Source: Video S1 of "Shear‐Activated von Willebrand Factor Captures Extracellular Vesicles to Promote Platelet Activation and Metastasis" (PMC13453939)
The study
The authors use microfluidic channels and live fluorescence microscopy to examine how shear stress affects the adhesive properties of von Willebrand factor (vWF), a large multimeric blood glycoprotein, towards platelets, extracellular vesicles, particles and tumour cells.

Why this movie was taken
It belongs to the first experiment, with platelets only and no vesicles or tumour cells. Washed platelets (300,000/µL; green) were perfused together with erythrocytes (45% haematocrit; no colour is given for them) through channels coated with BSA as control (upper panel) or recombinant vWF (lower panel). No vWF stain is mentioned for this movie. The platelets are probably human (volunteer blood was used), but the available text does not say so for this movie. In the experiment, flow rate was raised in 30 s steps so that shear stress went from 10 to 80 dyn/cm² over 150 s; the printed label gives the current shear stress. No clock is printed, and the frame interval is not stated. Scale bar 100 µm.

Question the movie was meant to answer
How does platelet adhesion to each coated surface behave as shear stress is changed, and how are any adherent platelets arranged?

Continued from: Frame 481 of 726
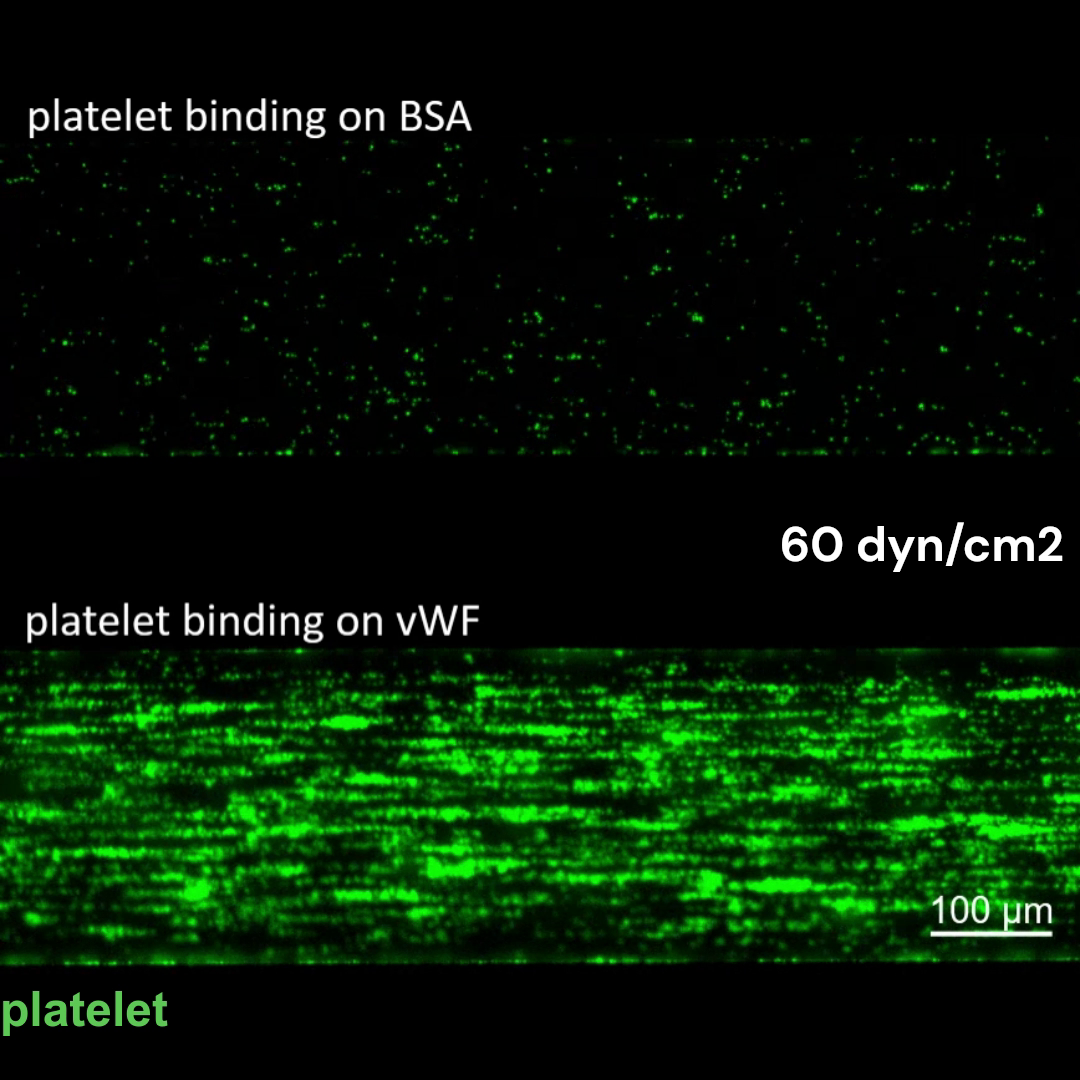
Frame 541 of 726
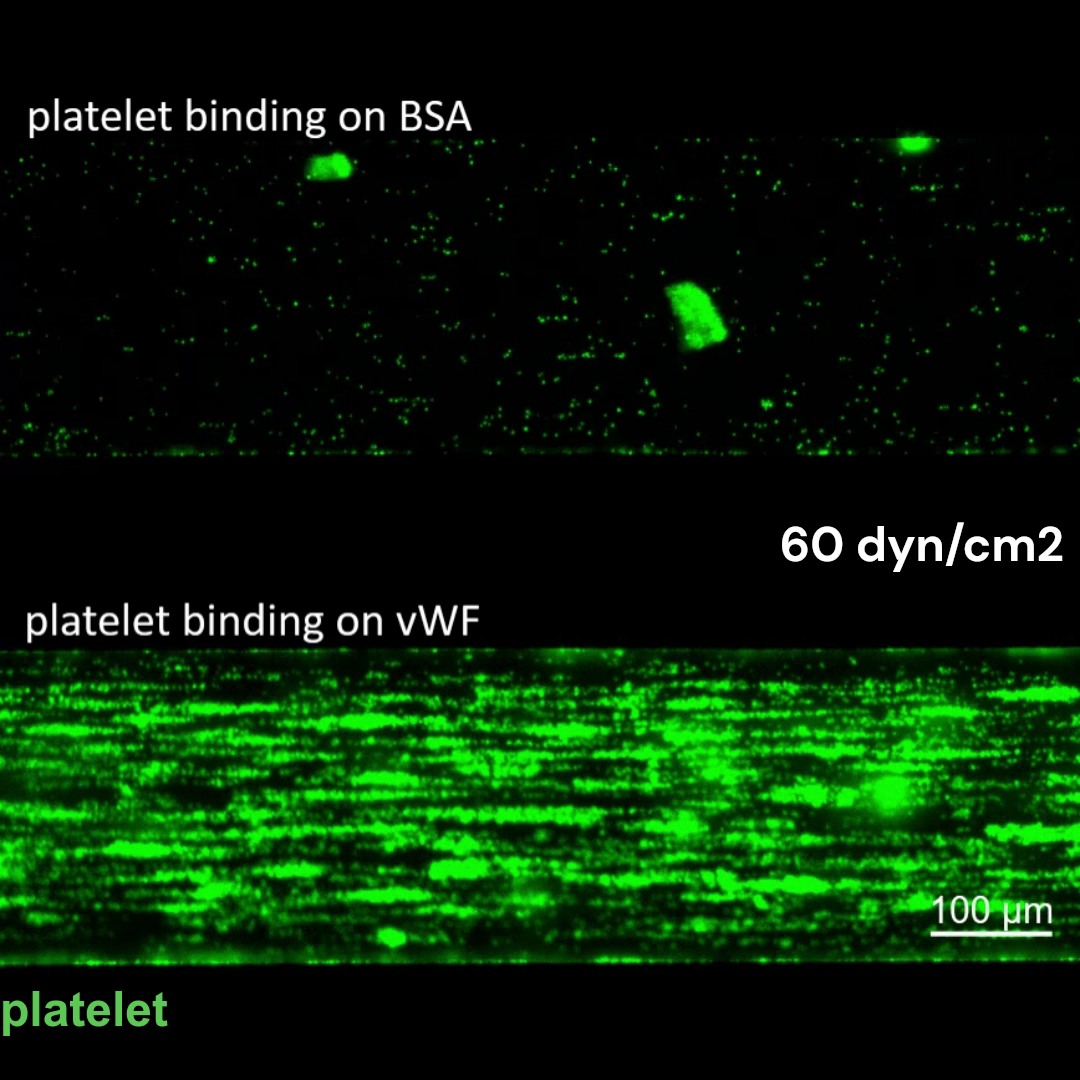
Platelets now cross the BSA surface repeatedly as large preformed aggregates, still at a printed 60 dyn/cm². Compact masses up to about 50 µm across appear from a little past the middle of the interval, without visible local growth, and they change in number and position from each image to the next. They probably formed or broke loose upstream, joined by αIIbβ3 with fibrinogen or platelet-released vWF, and are sliding or rolling past. Scattered BSA platelets do not build them, so absence of local growth still distinguishes this surface, although aggregates are not unique to vWF.

On vWF, strings thicken and become more continuous midway through the interval. One hazy mass appears and is soon gone; a later one lingers and drifts about 20 µm, suggesting aggregates contact the layer from above and are only sometimes held. Near one side wall, a small aggregate arrives, creeps downstream, then nearly stops, while a large mass farther downstream changes shape as it is held or displaced. Strings largely keep their positions, so vWF anchors the layer while aggregates remain more mobile.

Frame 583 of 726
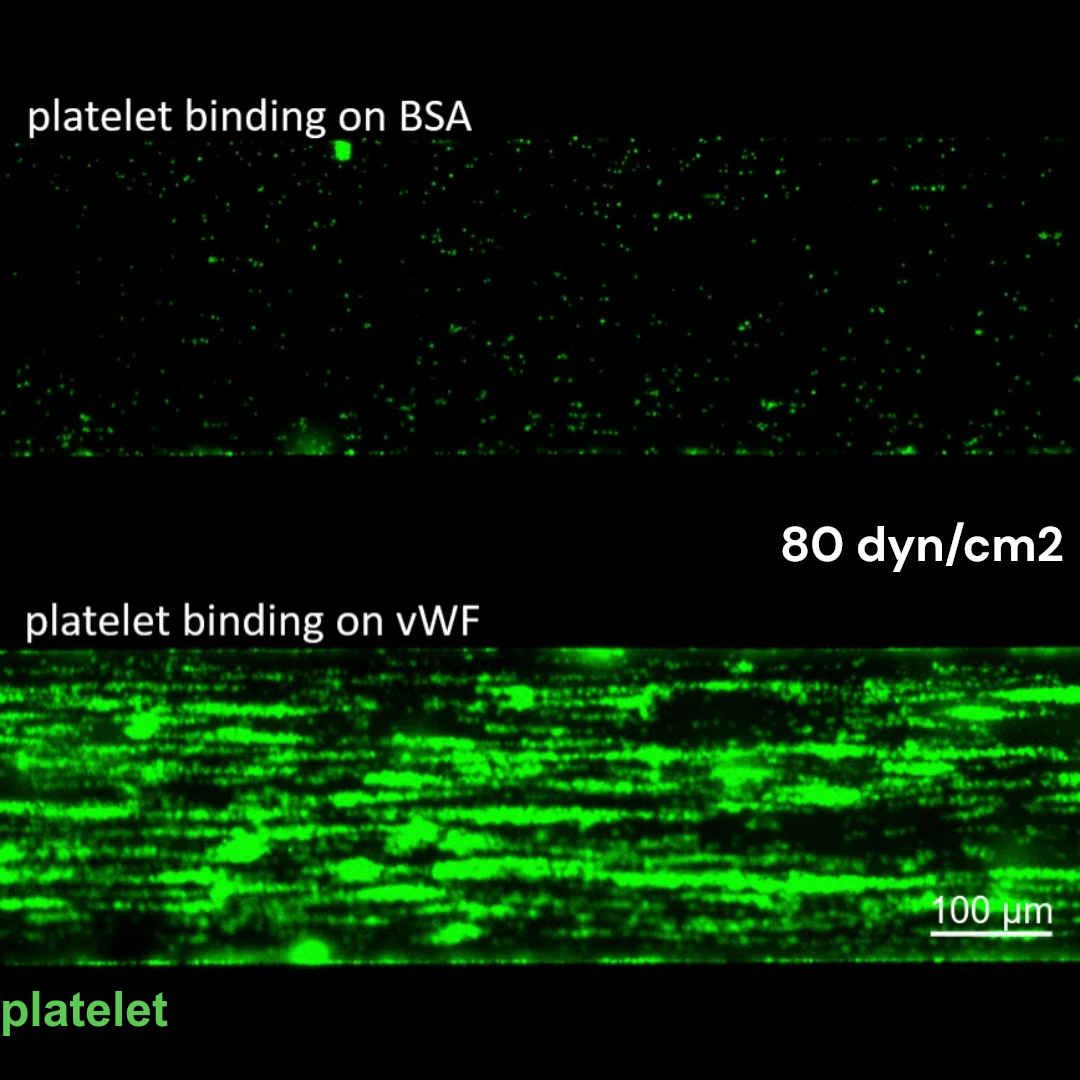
Platelets on vWF cross from gradual creep to detachment, as drag on large aggregates appears to outstrip the strength of their attachments. For most of the interval strings hold, while the hazy mass slides about 20 µm and a side-wall aggregate about 40 µm downstream. Then, in one image step at about frame 577, the share of vWF platelets keeping their places halves. The hazy mass is gone and a mass about 140 µm long appears, with a gap upstream of it. In the next image, now labelled 80 dyn/cm², that mass is gone, leaving a bare patch where it lay; another gap opens where a smaller aggregate sat.

BSA platelets also slip more in the same step, so a rise in flow probably triggered the losses, one image before the label changed; a break in recording remains possible. Moving aggregates probably bind platelets in the layer through αIIbβ3 and tear them away, although local detachment or broken vWF fibres could also clear these areas.

Many strings survive and some aggregates thicken, so capture and loss coexist, and the layer is now firmly anchored only in places. On BSA, aggregates still come and go, without local growth among its sparse platelets.

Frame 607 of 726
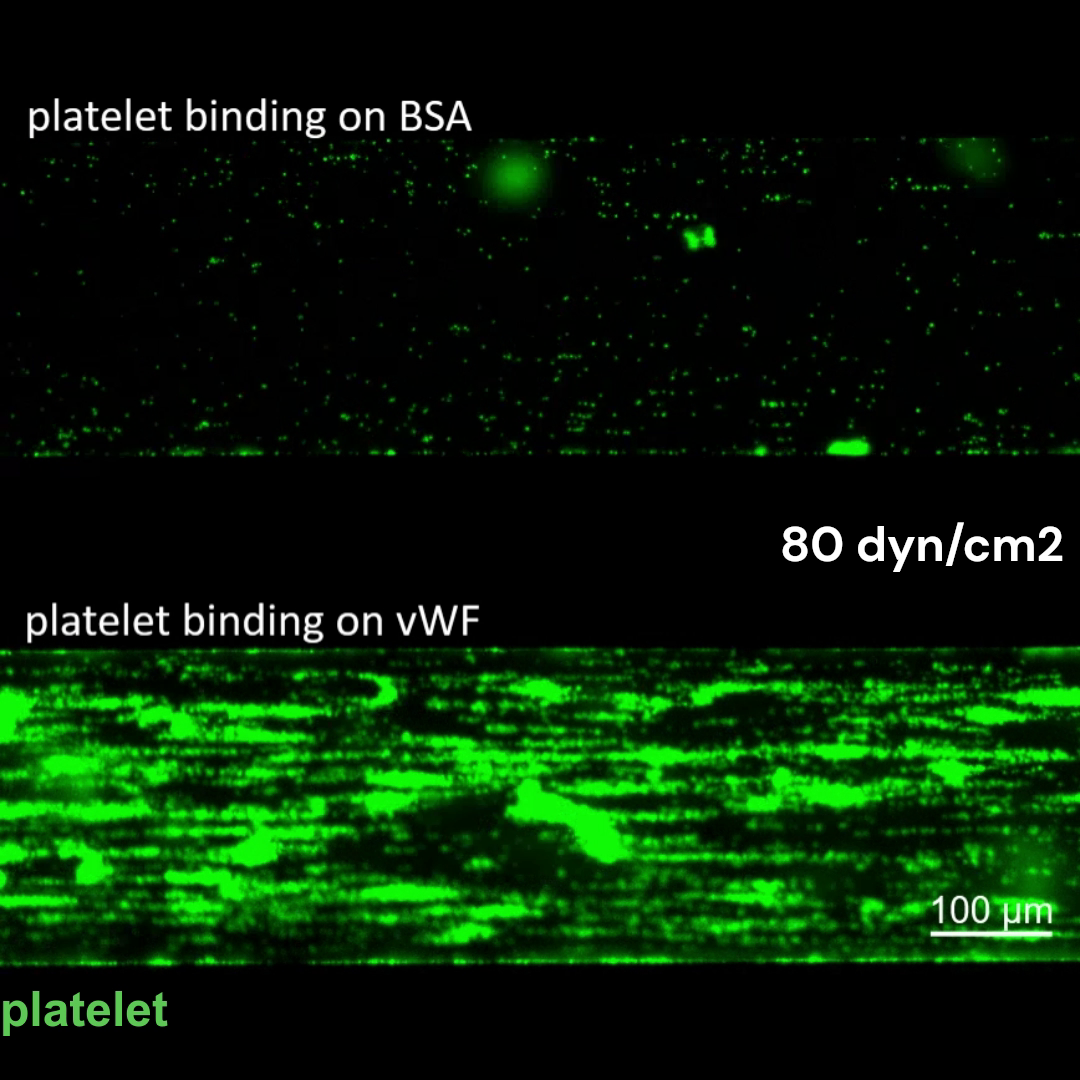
Drag is now peeling the platelet layer off vWF in connected sheets. First, a thick string's platelets bunch at its downstream end, and the resulting mass is soon gone, leaving a thinned lane. Beside it, an aggregate slips slowly and hooks around a neighbouring string. It then shifts abruptly between two successive images, about 1.2 s apart if the movie spans 150 s, becoming an oblique mass about 110 µm long with a nearly cleared wake upstream.

This supports my earlier idea that moving aggregates tear out the layer. Platelet-platelet αIIbβ3 bridges probably outlast the attachments beneath, so one slipping mass pulls its neighbours along. Only scattered platelets remain in the wake, so failure was probably near the coating, at GPIbα-A1 bonds or in vWF itself. Two side-wall aggregates also leave, yet many strings keep their positions.

On BSA, compact aggregates keep passing without growing or visibly stripping the sparse single platelets. About three in ten of these stay put over the interval at a printed 80 dyn/cm², and others creep or are replaced.

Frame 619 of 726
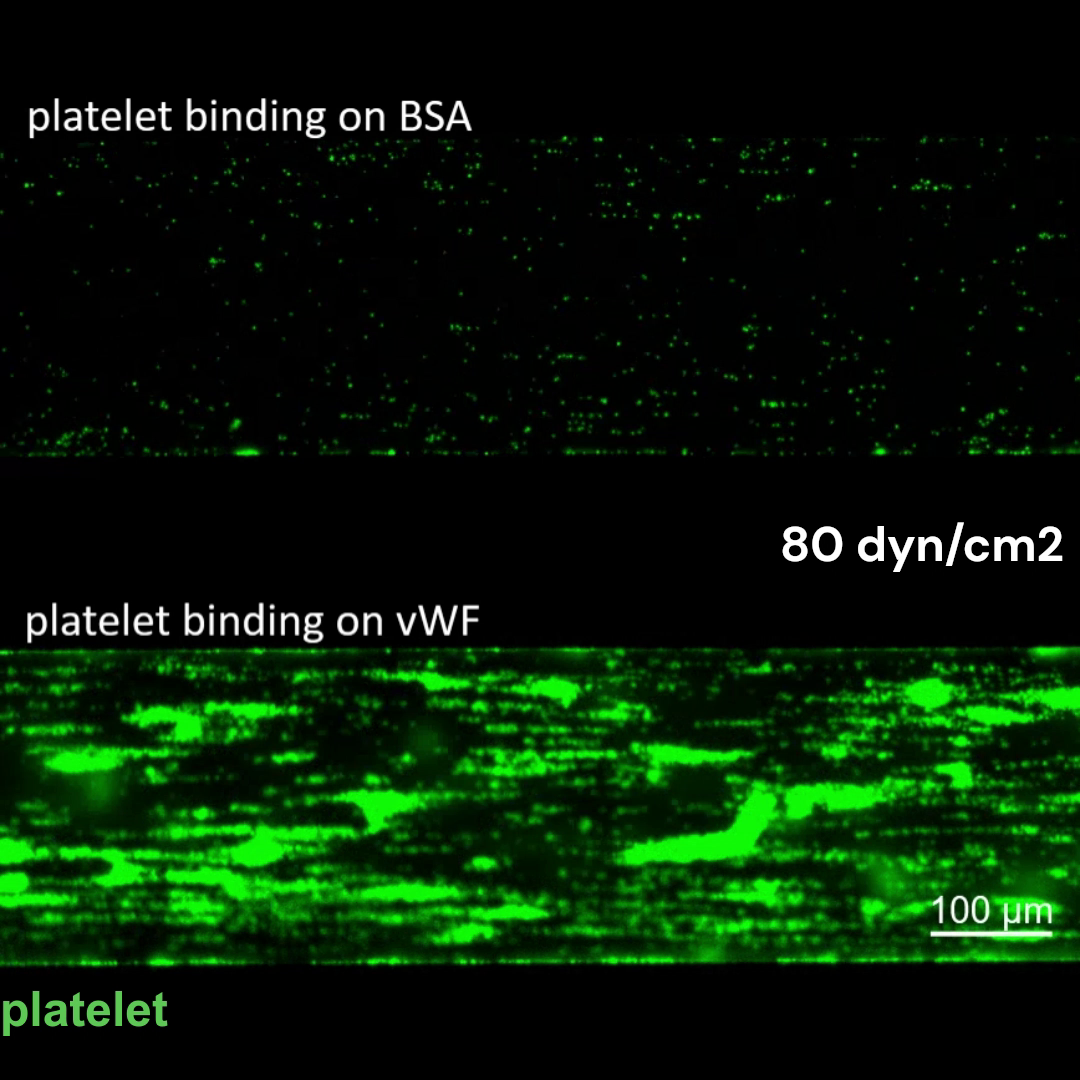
Platelets on vWF are now being stripped over a much wider area, and their aggregates behave as cohesive, deformable tissue. The oblique central mass first folds as its trailing end catches up with its leading end. That end then swings past, while the other stays roughly where it was, leaving a bent mass about 150 µm long trailing downstream. It was probably held at one surviving attachment and turned by drag like a flag, clearing string platelets in its path and perhaps adding some of them; sliding with reshaping is a less likely alternative.

Upstream, several strings vanish early in the interval, leaving broad, thinly populated patches. The hooked aggregate straightens and slips downstream, while other platelets bunch into a compact mass. This fits platelet–platelet bonds outlasting surface attachments. Strings on the opposite side of the channel largely hold, so failure remains local, perhaps where large aggregates concentrate drag.

On BSA, the large aggregates leave, but most sparse single platelets stay.

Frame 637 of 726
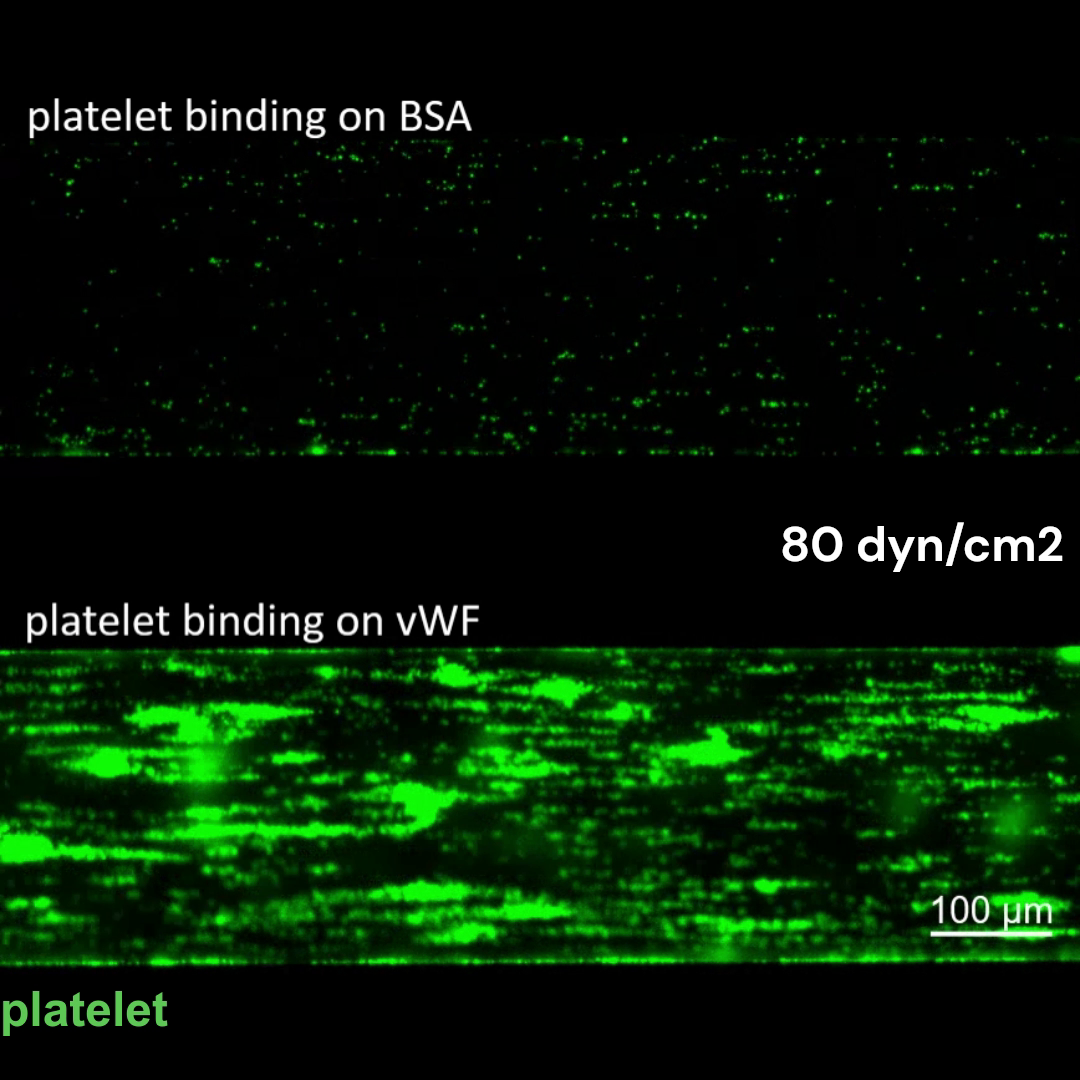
Platelets on vWF lose their large aggregates in sudden bursts. The bent central mass is gone by the very next image, probably because its last anchor fails. The aggregates just downstream go in the same step, within about 1.2 s if the movie spans 150 s, along with compact ones up to about 80 µm to the side, so the order of these losses cannot be told. Collision could explain losses directly in its path; those beside it were perhaps linked by platelet bridges or independently overloaded. Hazy material lingers downstream, probably loosened platelets above the layer.

Upstream, one aggregate slides about 40 µm without breaking up, then the thick strings and aggregates beside it vanish late in the interval, while another aggregate bunches into a compact mass. These losses now outweigh capture: platelet signal over the whole vWF field is about a third below its peak. Thin rows and single platelets survive in the thinned areas, fitting the lower drag on cells lying close to the wall: bulk, rather than shear alone, probably sets when attachments fail.

On BSA, small side-wall aggregates creep up to about 55 µm, and the single platelets mostly stay or creep only a short way.

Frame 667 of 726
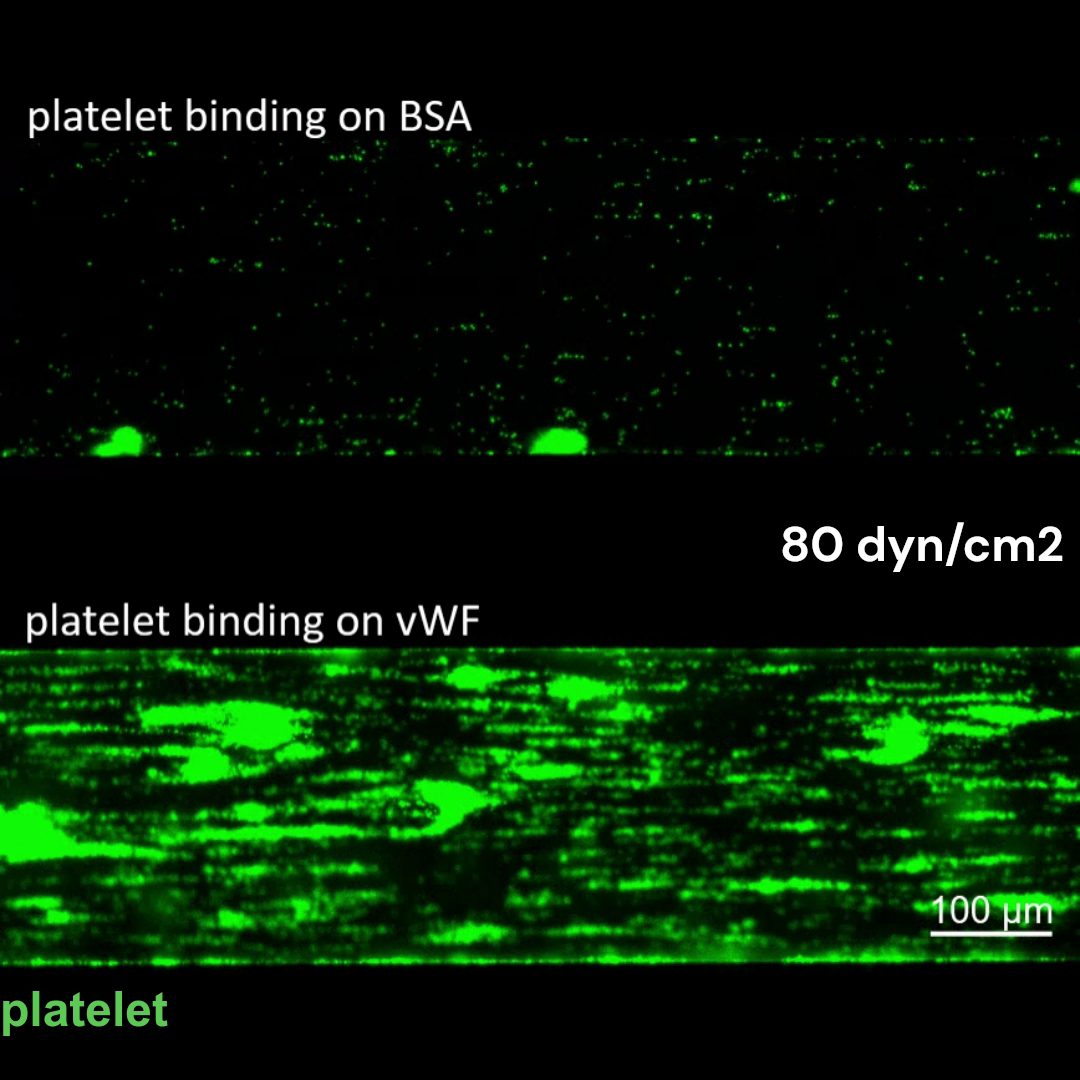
Platelet aggregates on vWF now break loose, slide and sometimes catch again, so detachment is not always final at a printed 80 dyn/cm². One mid-channel aggregate creeps slowly until a hazy mass reaches it, then thickens, shifts about 110 µm downstream between two successive images, about 1.2 s apart if the movie spans 150 s, and soon nearly stops. The newcomer probably bonded to it, adding drag until its attachments failed. Fresh GPIbα-A1 tethers, or αIIbβ3 contacts with string platelets, could explain the re-arrest. It leaves a thinned wake and has probably gathered up platelets from it.

Near one side wall, strings bunch into a mass that slides off, opening a nearly bare gap. Farther upstream, aggregates thicken and one jumps about 60 µm, so growth and loss continue together, and the total on vWF recovers slightly. Many thin strings persist, supporting the link between bulk and failure.

On BSA, large aggregates reach or pass along the side wall without local growth. The single platelets are now thinning and are clearly fewer than before the aggregates began to pass, perhaps through passing aggregates or sustained drag.

